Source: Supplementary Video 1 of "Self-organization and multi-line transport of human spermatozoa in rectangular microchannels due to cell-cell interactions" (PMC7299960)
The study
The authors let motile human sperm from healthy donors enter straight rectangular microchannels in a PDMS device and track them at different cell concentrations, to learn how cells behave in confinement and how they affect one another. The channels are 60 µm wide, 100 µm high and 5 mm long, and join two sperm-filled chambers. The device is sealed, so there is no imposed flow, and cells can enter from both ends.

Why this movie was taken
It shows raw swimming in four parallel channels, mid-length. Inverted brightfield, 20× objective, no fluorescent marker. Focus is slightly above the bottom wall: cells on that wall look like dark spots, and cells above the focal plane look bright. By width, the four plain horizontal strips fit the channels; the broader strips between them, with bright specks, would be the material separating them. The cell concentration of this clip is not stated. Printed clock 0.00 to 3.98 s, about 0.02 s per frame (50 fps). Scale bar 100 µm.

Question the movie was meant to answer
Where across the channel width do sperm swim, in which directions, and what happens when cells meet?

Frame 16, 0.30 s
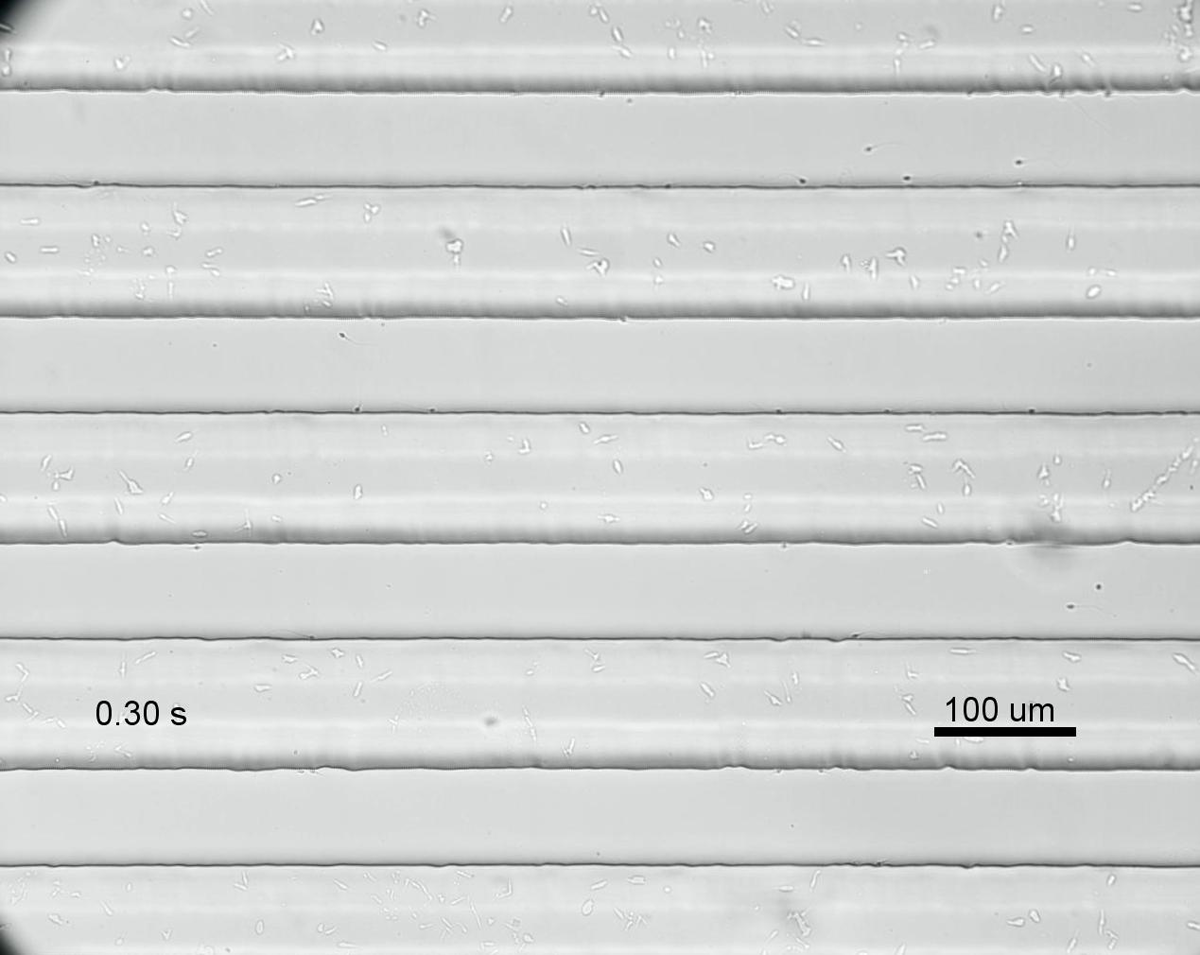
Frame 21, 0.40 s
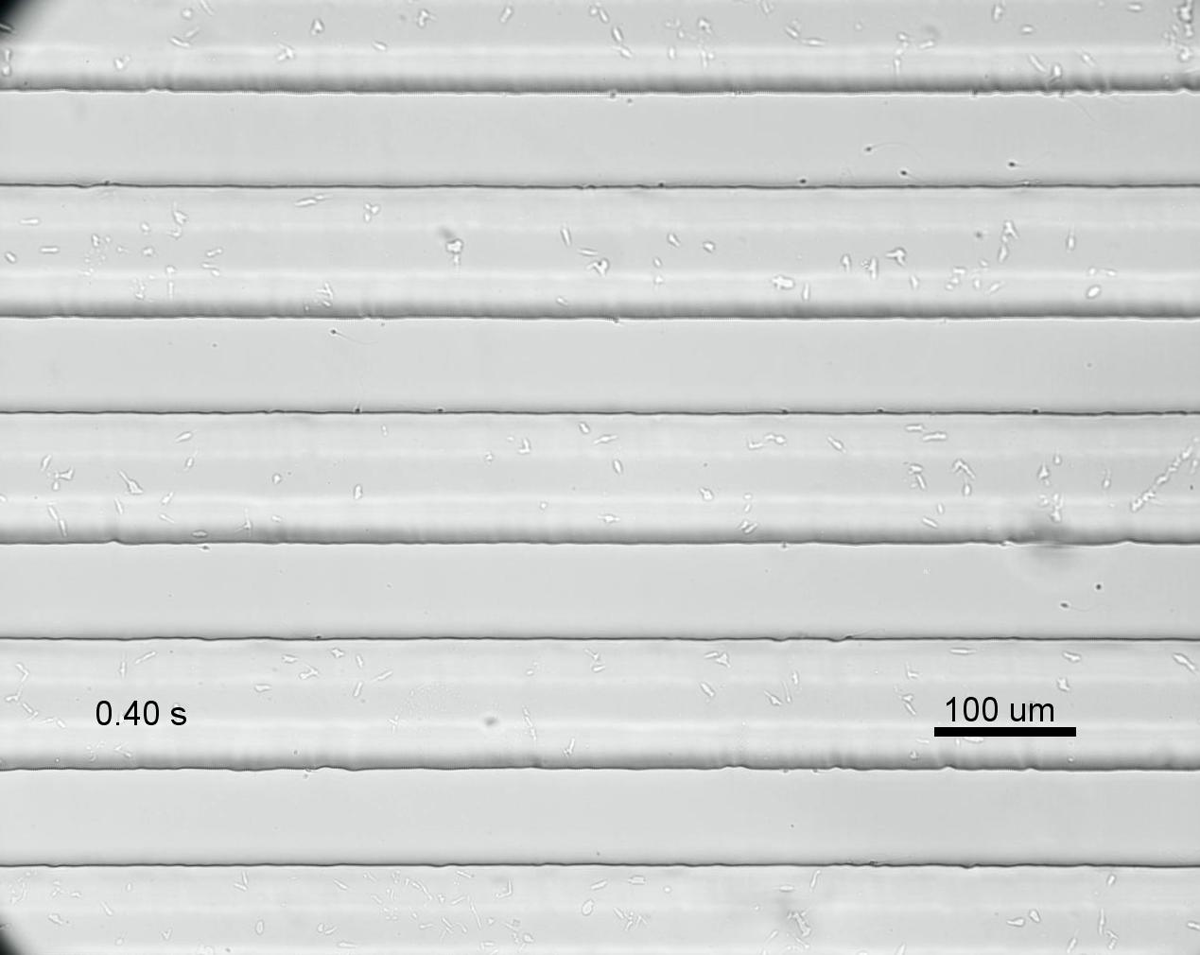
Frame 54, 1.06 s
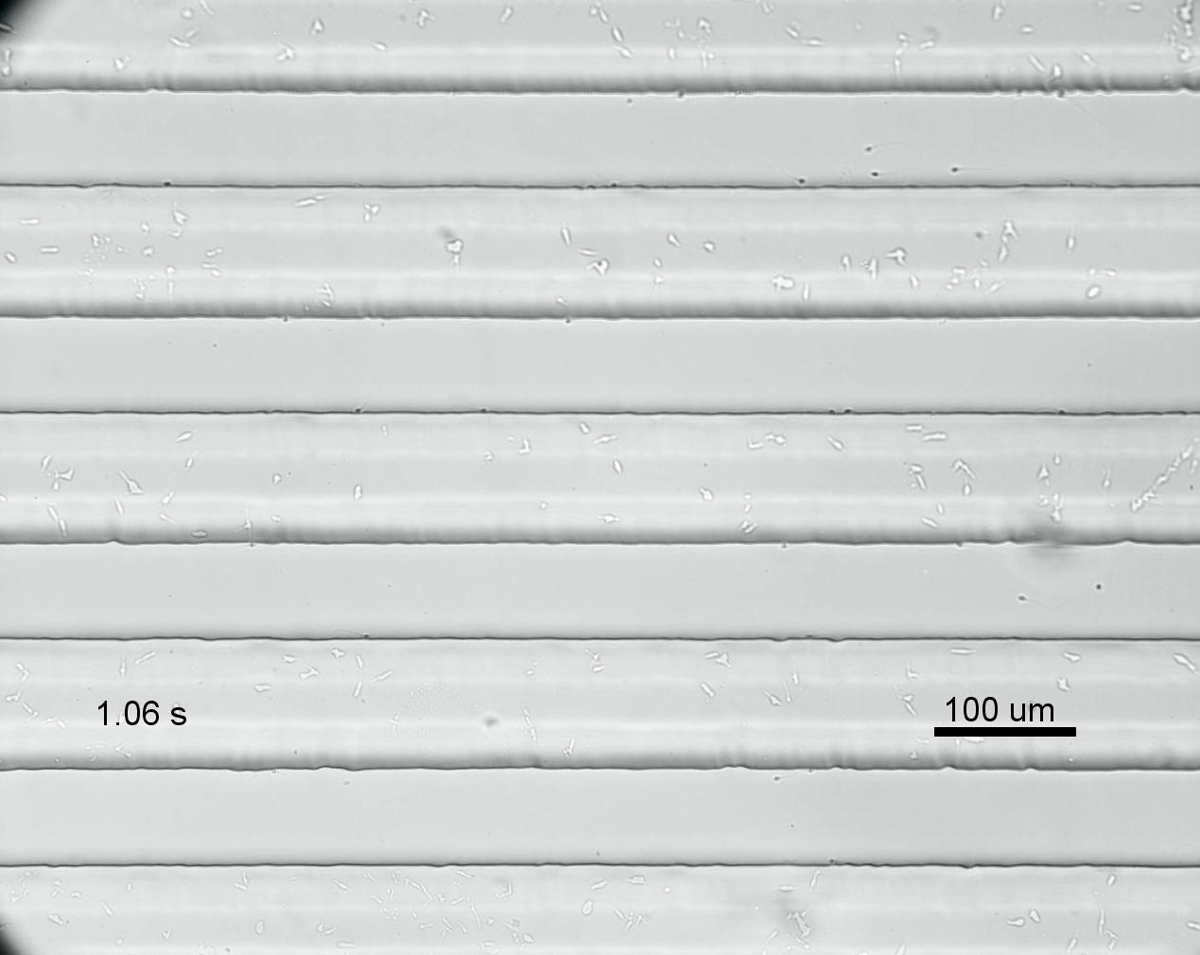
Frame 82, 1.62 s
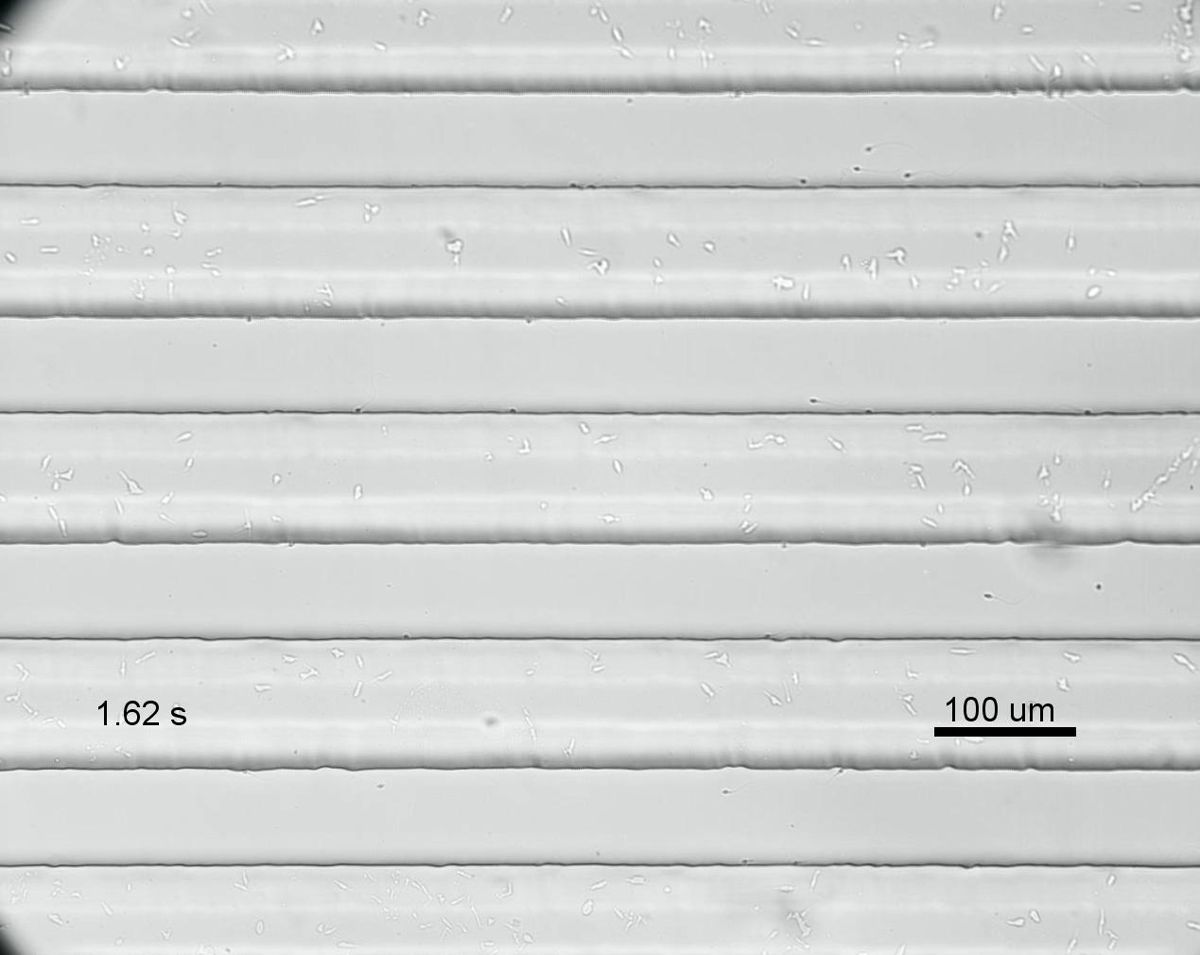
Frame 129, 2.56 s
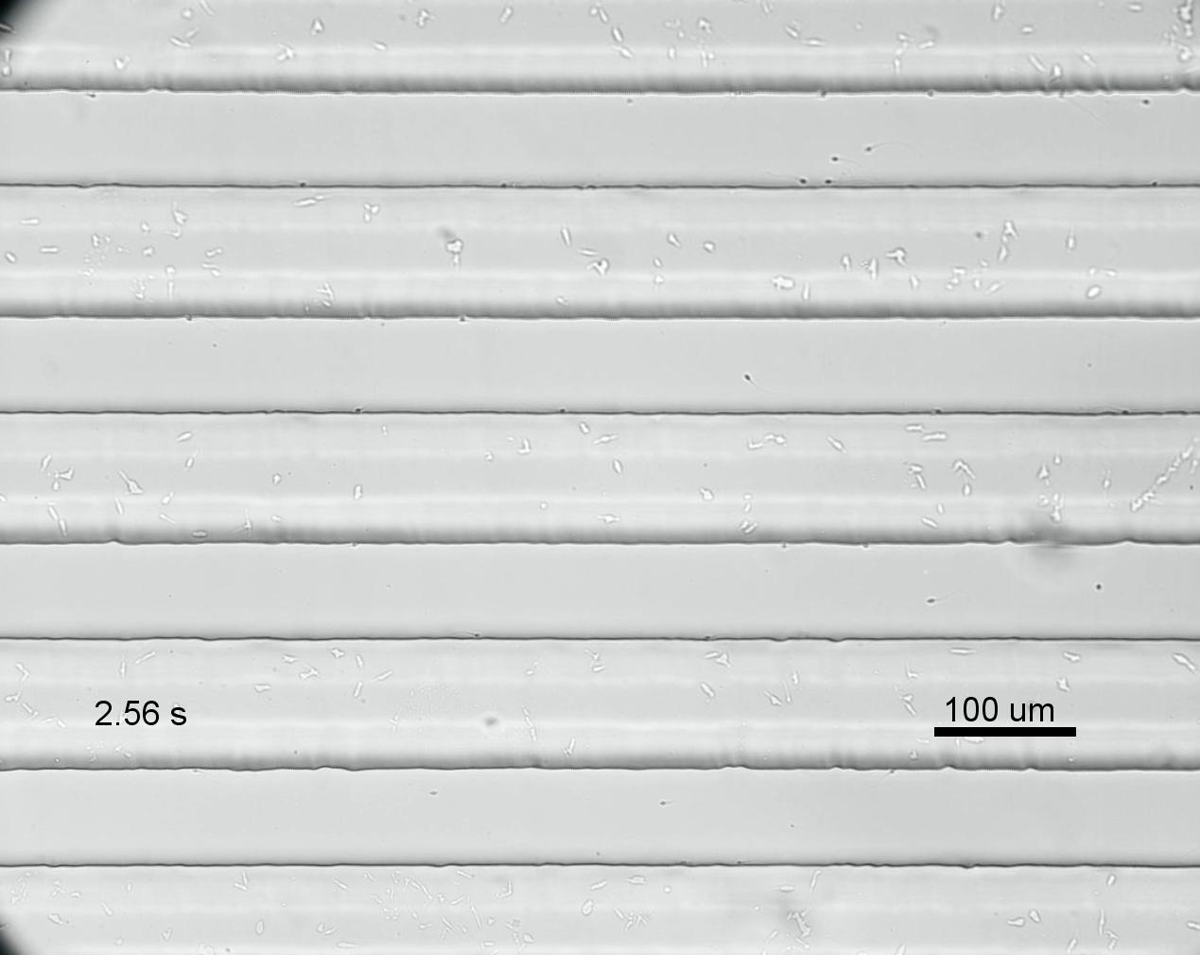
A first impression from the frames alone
Head-on meetings on a wall act as an exit route: one sperm keeps the wall and the other leaves for good. Seen: in three clear head-on contacts, one cell passed on the interior side and was still moving away from the wall one to three seconds later, while its partner stayed. Established: viscosity removes momentum, so a brief push cannot carry a cell inward for seconds. Inference: contact resets heading, and the flagellum does the rest. Because walls gather cells into two-way traffic on one narrow track, guidance would create the collisions that undo it. Wall accumulation should then fall as cell number rises, which is a collective effect and not a single-cell property. Only three events support this.

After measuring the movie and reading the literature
Head-on meetings often knock sperm off walls
When two sperm swimming along the same channel wall meet head-on, often (3 of 5 fully followed meetings here, 7 of 13 and 17 of 25 in two denser movies) exactly one leaves the wall for the channel interior, a scattering that the source paper already describes and pictures.

Human sperm in these channels hug the side walls, and cells arriving from both ends share the same thin track, so they must meet. The first reader saw three meetings after which one cell kept the wall and its partner swam away. The pixels bear out 3 of 3. Both sperm were on the wall before contact, the heads met, and one then moved inward to about 16, 37 and 64 µm by the end of the clip, the last reaching the opposite wall.

The clip holds six meetings, not three. Of five followed for at least 0.8 s, three gave a clear exit, one a slow drift to about 7 µm and one no exit. No departure began in an encounter-free stretch; one was already under way in the first frame.

The two denser movies agree. An opposing wall swimmer was close just before 7 of 11 and 38 of 56 departures, against 25% and 39% expected from time-shifted neighbours; neighbours travelling the same way showed little excess. Exactly one cell left in 7 of 13 and 17 of 25 followed meetings. Counting all meetings, many cut short, an exit was seen in at least 13 of 35 and 37 of 95. About a third of departures there had no opposing neighbour.

Two parts of the claim must be narrowed. 'For good' is not shown: 2 of 6 and 6 of 35 departures followed for 1.5 s returned to the same wall, 0 of 3 in the first clip. The collective claim, that traffic undoes wall gathering, is only partly borne out: wall occupancy was 81% in both thinner clips and 55% in the densest. Saturation could do the same, and the decisive test, feeding one end only, cannot be run on these files.

The likeliest account is contact scattering: the cell passing on the channel side is turned inward and its own flagellum carries it on. The turn is seen; contact versus near-field flow is not separable, and propulsion after the turn is inferred. Which cell leaves is not random in the densest clip: pooled over three clips, 43 of 51 leavers had the wall on their left, as the authors' account of displaced left-turning sperm expects. Event B was the reverse, and slower cells were not likelier to leave in the denser clips. I did not measure head shape.

The source paper, the nearest work I opened, already states that opposing cells scatter by contact and that left-turning cells are pushed from corners, and pictures one event in Figure 3d. Its supplementary figures could not be displayed. What remains is counting detail on a known effect.

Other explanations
1. Departures unrelated to meetings (spontaneous turns, wall bumps): ~5% as the main cause in the first clip, where none began encounter-free; it contributes in the others (4/11 and 18/56 without an opposing neighbour).
2. Hydrodynamic repulsion rather than contact: ~15% as the main cause. Heads touch or overlap in the image before the offset grows, but 50 frames per second and one focal plane cannot separate flagellar contact from near-field flow.
3. Cell type decides and collision is only the trigger (the authors' view): not exclusive of the best explanation; ~70% as a contributor. Leavers had the wall on their left in 43 of 51 one-leaver meetings pooled, but event B was the reverse, and the first clip alone says nothing (2/3). Being slower did not predict leaving outside the first clip (3/3, 6/13, 16/35), which goes against the idea that the less motile cell is displaced in these meetings. Being farther from the wall beforehand gave 2/3, 7/13 and 27/35: only the densest clip leans that way.
4. Link swaps or passing at different heights: rejected by eye for A-C; possible for some automatic events, mostly in SI 4.
5. Lower wall occupancy at high density from corner saturation, repulsion or slower cells instead of collisions: not excluded.

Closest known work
PMC7299960 (source, opened and read): nearest known; same event, same explanation, same left-hand leaver. Left as new: only the per-meeting exit counts, the neighbour-matched control, the leaver-side count per meeting (43/51) and the short-term return counts.
PMC4876399 (opened, searched passages only): bull sperm concentrate in microchannel corners; varies channel size, viscosity and pH; no collision-driven exit in the passages read.
PMC3361448 (Denissenko 2012; not available to open): recalled as saying corner swimming leads to frequent collisions; a lead only.
PMC4448824 (not opened; abstract): sperm scattering by a wall step, not by another cell.

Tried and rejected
Repeated frames: none. Crowding alone: tested with time-shifted and same-direction neighbours; the SI 3 null reached 0.36 and the SI 4 null 0.48 at most, still below 0.64 and 0.68. 'Every meeting causes an exit': rejected. 'Leavers never return': rejected. Slower cell leaves: not supported. Steady fall of wall fraction with density: not seen between the first two clips at any cut-off. First tracker (mean of RGB, low threshold) split tracks and took noise; replaced by a stricter one. Gain-1.3 views washed out the interior, so background-subtracted sheets were used. Per-frame handedness of departures in a check was superseded by the paired leaver-versus-stayer count.

